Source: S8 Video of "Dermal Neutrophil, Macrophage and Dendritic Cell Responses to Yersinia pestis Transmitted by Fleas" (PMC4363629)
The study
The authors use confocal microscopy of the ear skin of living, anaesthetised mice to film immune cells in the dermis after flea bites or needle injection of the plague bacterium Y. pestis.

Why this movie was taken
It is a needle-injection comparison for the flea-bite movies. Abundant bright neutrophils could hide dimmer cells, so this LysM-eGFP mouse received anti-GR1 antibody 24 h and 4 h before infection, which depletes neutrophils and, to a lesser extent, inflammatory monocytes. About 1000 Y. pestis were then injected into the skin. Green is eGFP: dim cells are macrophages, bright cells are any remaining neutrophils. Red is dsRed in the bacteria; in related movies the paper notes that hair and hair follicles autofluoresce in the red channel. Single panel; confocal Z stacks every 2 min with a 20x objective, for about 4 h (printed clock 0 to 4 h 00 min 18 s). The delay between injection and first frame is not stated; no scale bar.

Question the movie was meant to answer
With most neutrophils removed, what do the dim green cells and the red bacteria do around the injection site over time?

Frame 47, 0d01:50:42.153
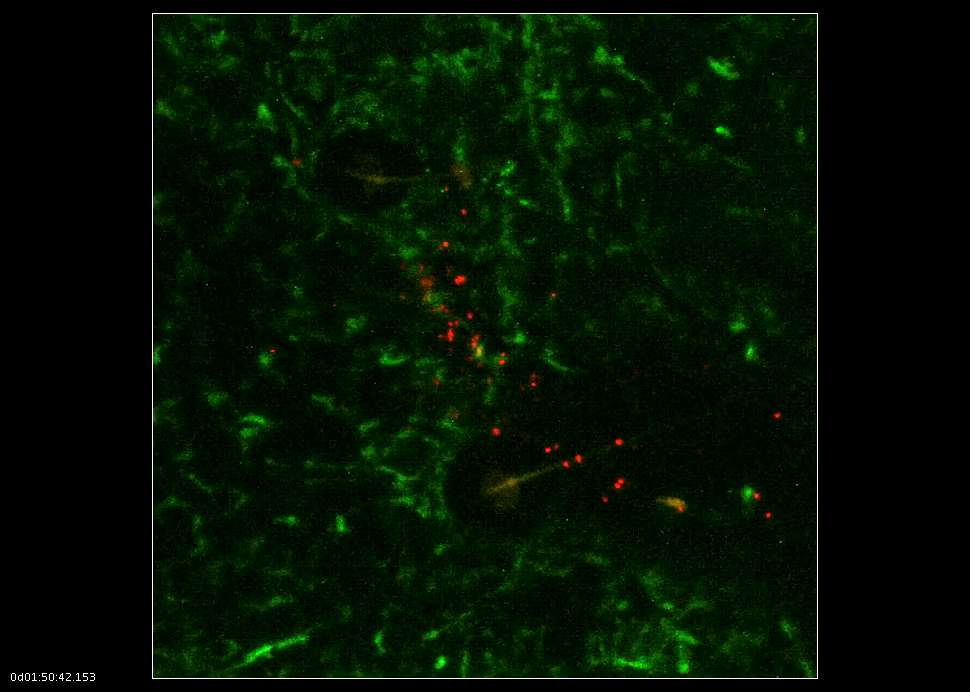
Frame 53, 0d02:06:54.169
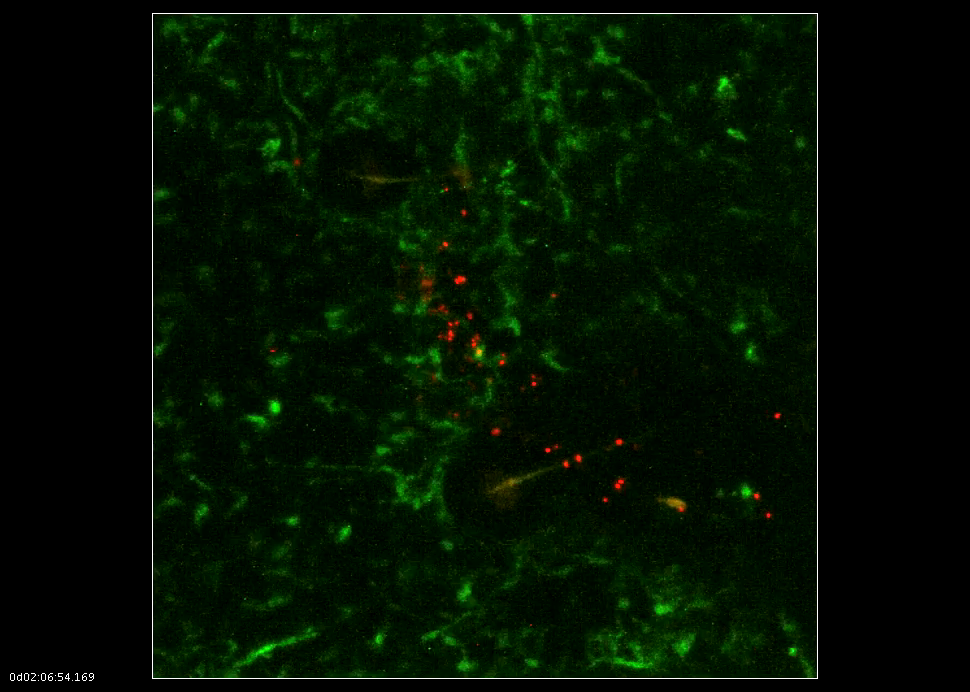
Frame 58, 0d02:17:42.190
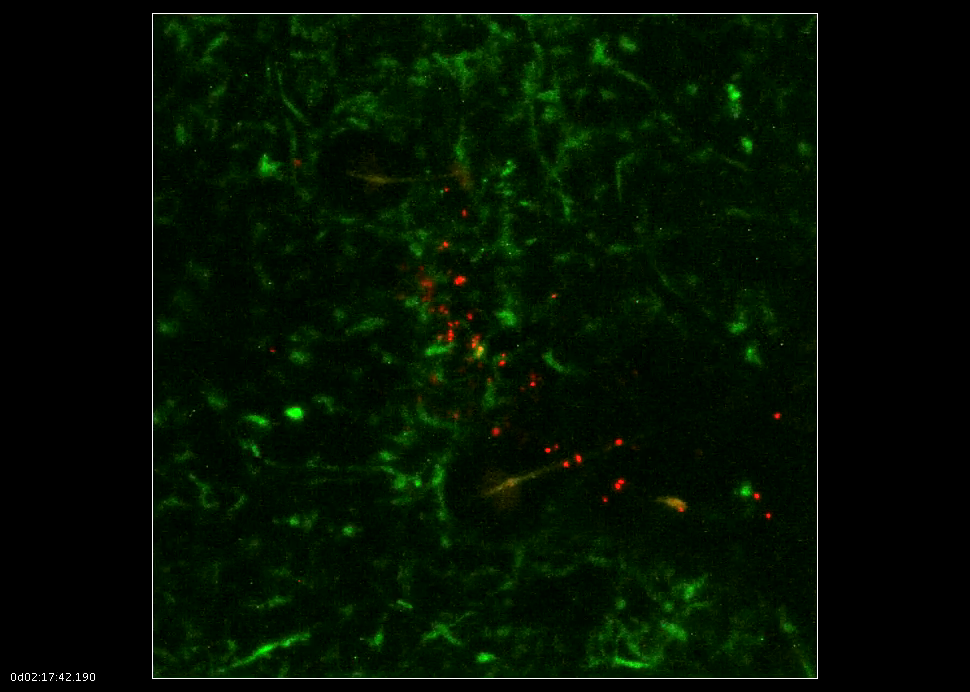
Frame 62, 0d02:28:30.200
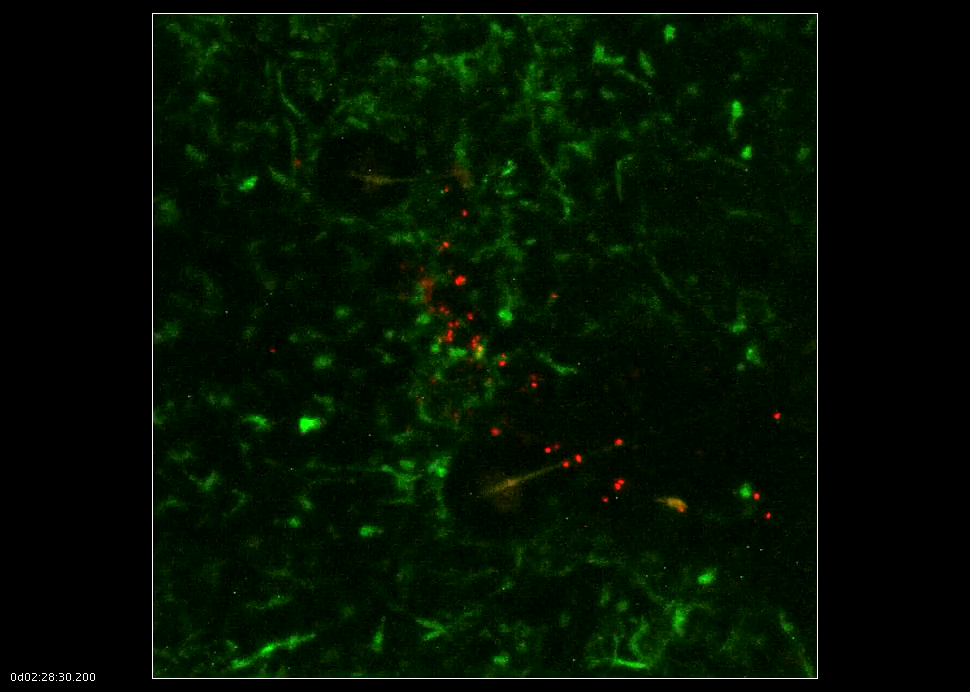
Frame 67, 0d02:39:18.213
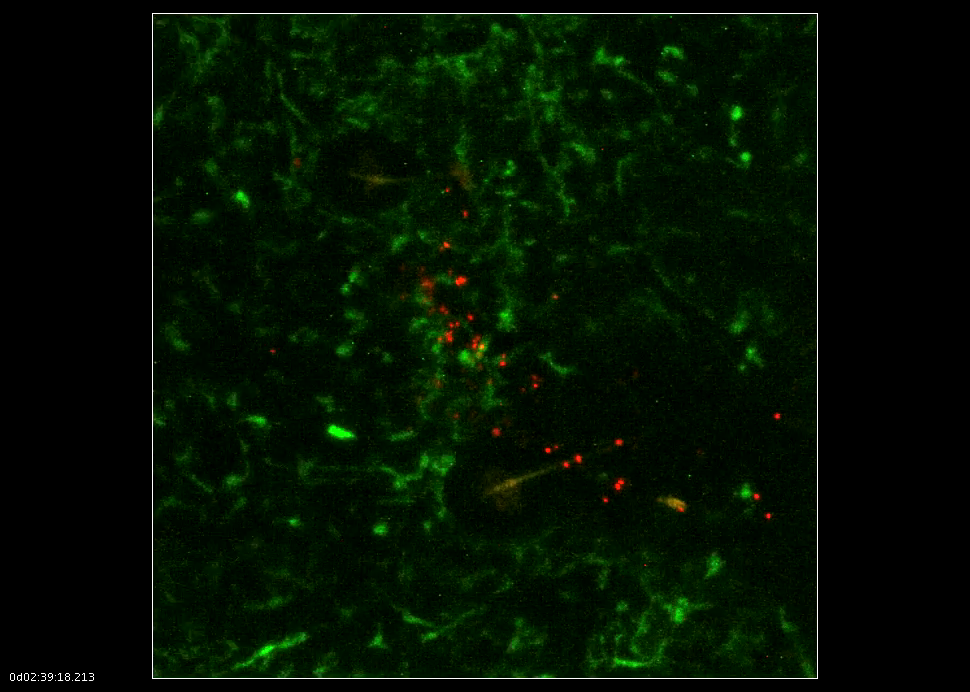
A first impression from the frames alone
Late, slow convergence of mostly dim eGFP cells on the bacteria despite neutrophil depletion. Seen: dim cells mostly hold position for the first hour or more. Individual cells then crawl inward from about 1 h 40 min, and eGFP signal builds among the lower bacteria from about 2 h 30 min to the end. Known: resident dermal macrophages are usually described as largely sessile, and fast recruitment to damage is mainly by neutrophils. Inference: with neutrophils removed, a slower second tier (motile macrophages or incoming monocytes) may become visible, delayed by hours. The hazy eGFP between bacteria could also be macrophage processes wrapping a lesion, as reported for 'cloaking' in other tissues. The cue could be injury rather than Y. pestis.

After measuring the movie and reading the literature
Dim skin cells slowly gather at plague injection
In one mouse with most neutrophils removed, 42 of 70 tracked dim green cells that moved after the first 100 minutes headed toward the injected plague bacteria and only 3 headed away, a gathering the authors already reported for this movie without giving its timing.

What could not be tested comes first. No depleted mouse with a sterile needle, killed bacteria or cell-type labels is available, so neither the cue nor the identity of the moving cells is settled, and there is one such movie.

The gathering itself is real. Counting each track once, 42 of 70 dim cells that moved after about 103 minutes headed toward the bacteria and 3 headed away; shuffling their displacements never reproduced this. Before that time 11 of 21 headed toward and 5 away, no better than shuffled. Cells were nearly still at first: 1-3% moved appreciably in the first 38 minutes, 11-17% after about 76, at 0.7-0.9 micrometres per minute. Green signal among the lower bacteria was flat for about two hours, left baseline near 127 minutes and nearly doubled, without a matching rise in the surrounding rings. Drift was a few pixels.

Some measurements weaken the picture. Bright cells converge too (24 of 38) and start earlier, so the onset is not sharp when all cells are pooled. Nearly half of the brightening comes from brighter pixels. A random-centre test reached only p=0.06, and the best-fitting centre lies about 60 pixels to one side of the cluster.

In non-depleted mice the same count finds dim cells heading in at an uninfected flea bite (13 of 23, 1 away) and two infected bites (31 of 45 and 29 of 39). It fails at a bite without transmission (7 of 36 toward, 9 away), despite marked tissue damage. So neither depletion nor bacteria is necessary for such movement, but damage does not always give it. Slow mobilisation of dermal macrophages to a damaged spot, made visible by depletion, is the best reading at about 60%; incoming monocytes are the main rival. Wrapping by stationary cells cannot be the whole story, since cell bodies travelled 30-97 micrometres.

The authors already say this. Their text reports movement of dim macrophages toward the injection site in this movie and likens it to flea bites. Figures 1 to 5 do not show the depleted mouse. Outside the paper, dermal macrophages of neutrophil-depleted LysM-GFP mice were filmed responding to laser wounds within 90 minutes. What remains is a time course from one mouse with an unknown interval after injection: a confirmed observation, but an ordinary finding.

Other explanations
(1) Incoming monocytes, or a mix with residents: about 25%. For: some movers enter at the field edge; anti-GR1 depletes monocytes only partly; movers span a range of brightness. Against: many tracks begin inside the field with dim brightness. Untestable without labels.
(2) Residual neutrophils as the main source: about 10%. For: 24 of 38 bright late tracks head inward; pixels >160 rise from 0.24 to 2.78% of the box. Against: dim tracks alone show the bias; onset precedes the late bright cells; over half the rise is in pixels <110.
(3) Focus, drift or display: under 3%. Against: small drift, no matching rise in the surrounding rings.
(4) Cloaking by processes of cells that stay put: may add to the haze, not resolved at this magnification; not the sole cause, as bodies travel 30-97 um.
(5) A cue specific to Y. pestis in this movie: not excluded. S4 and S5 (infected) are the strongest, S2 (no bacteria) is negative, but S1 (uninfected) is positive. These differ in mouse, damage and fleas, so they do not isolate the cue.

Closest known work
Nearest: PMC4363629 (source; opened): same movie, same claim; only the time course, speed and counts are left. Nearest outside: PMC8963880 (eLife 2022; passages opened): GFP dermal macrophages in Lyz2-GFP mouse ear, neutrophils depleted with anti-Ly6G, protrusions and cell-body displacement (24% of 34 wild-type cells) toward a laser wound within 90 min. Same reporter, tissue and depletion logic; differs in sterile wound, shorter film, no bacteria. It cites Uderhardt 2019 (cloaking) and Lammermann 2013, which I did not open. PMC7660907 (passages opened): dermal resident macrophages and neutrophils at sand fly bites with Leishmania; I found no hours-late convergence in the passages read. PMC7717515 (passages opened): LysM-EGFP ear with S. aureus biofilm beads; recruited cells tracked; I saw no neutrophil depletion in the passages read.

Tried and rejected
Rejected: drift, field-wide brightness or focus change, duplicated frames as the cause, bright cells as sole source. Replaced: my first significance test counted several windows per track; a check gives one vote per track. My first S2 test used a point between its bite sites and gave a weak bias (p=0.03 early, 0.17 late); using the actual sites removed it (p=0.80 early, 0.20 late), so S2 is negative. Not decisive: random-centre null p=0.06. Limits: 2D projection, brightness cut-off of 100 chosen by me and not calibrated between movies, sites in bite movies chosen by hand, early counts in S1 and S4 too small to test (5 and 1 dim movers).

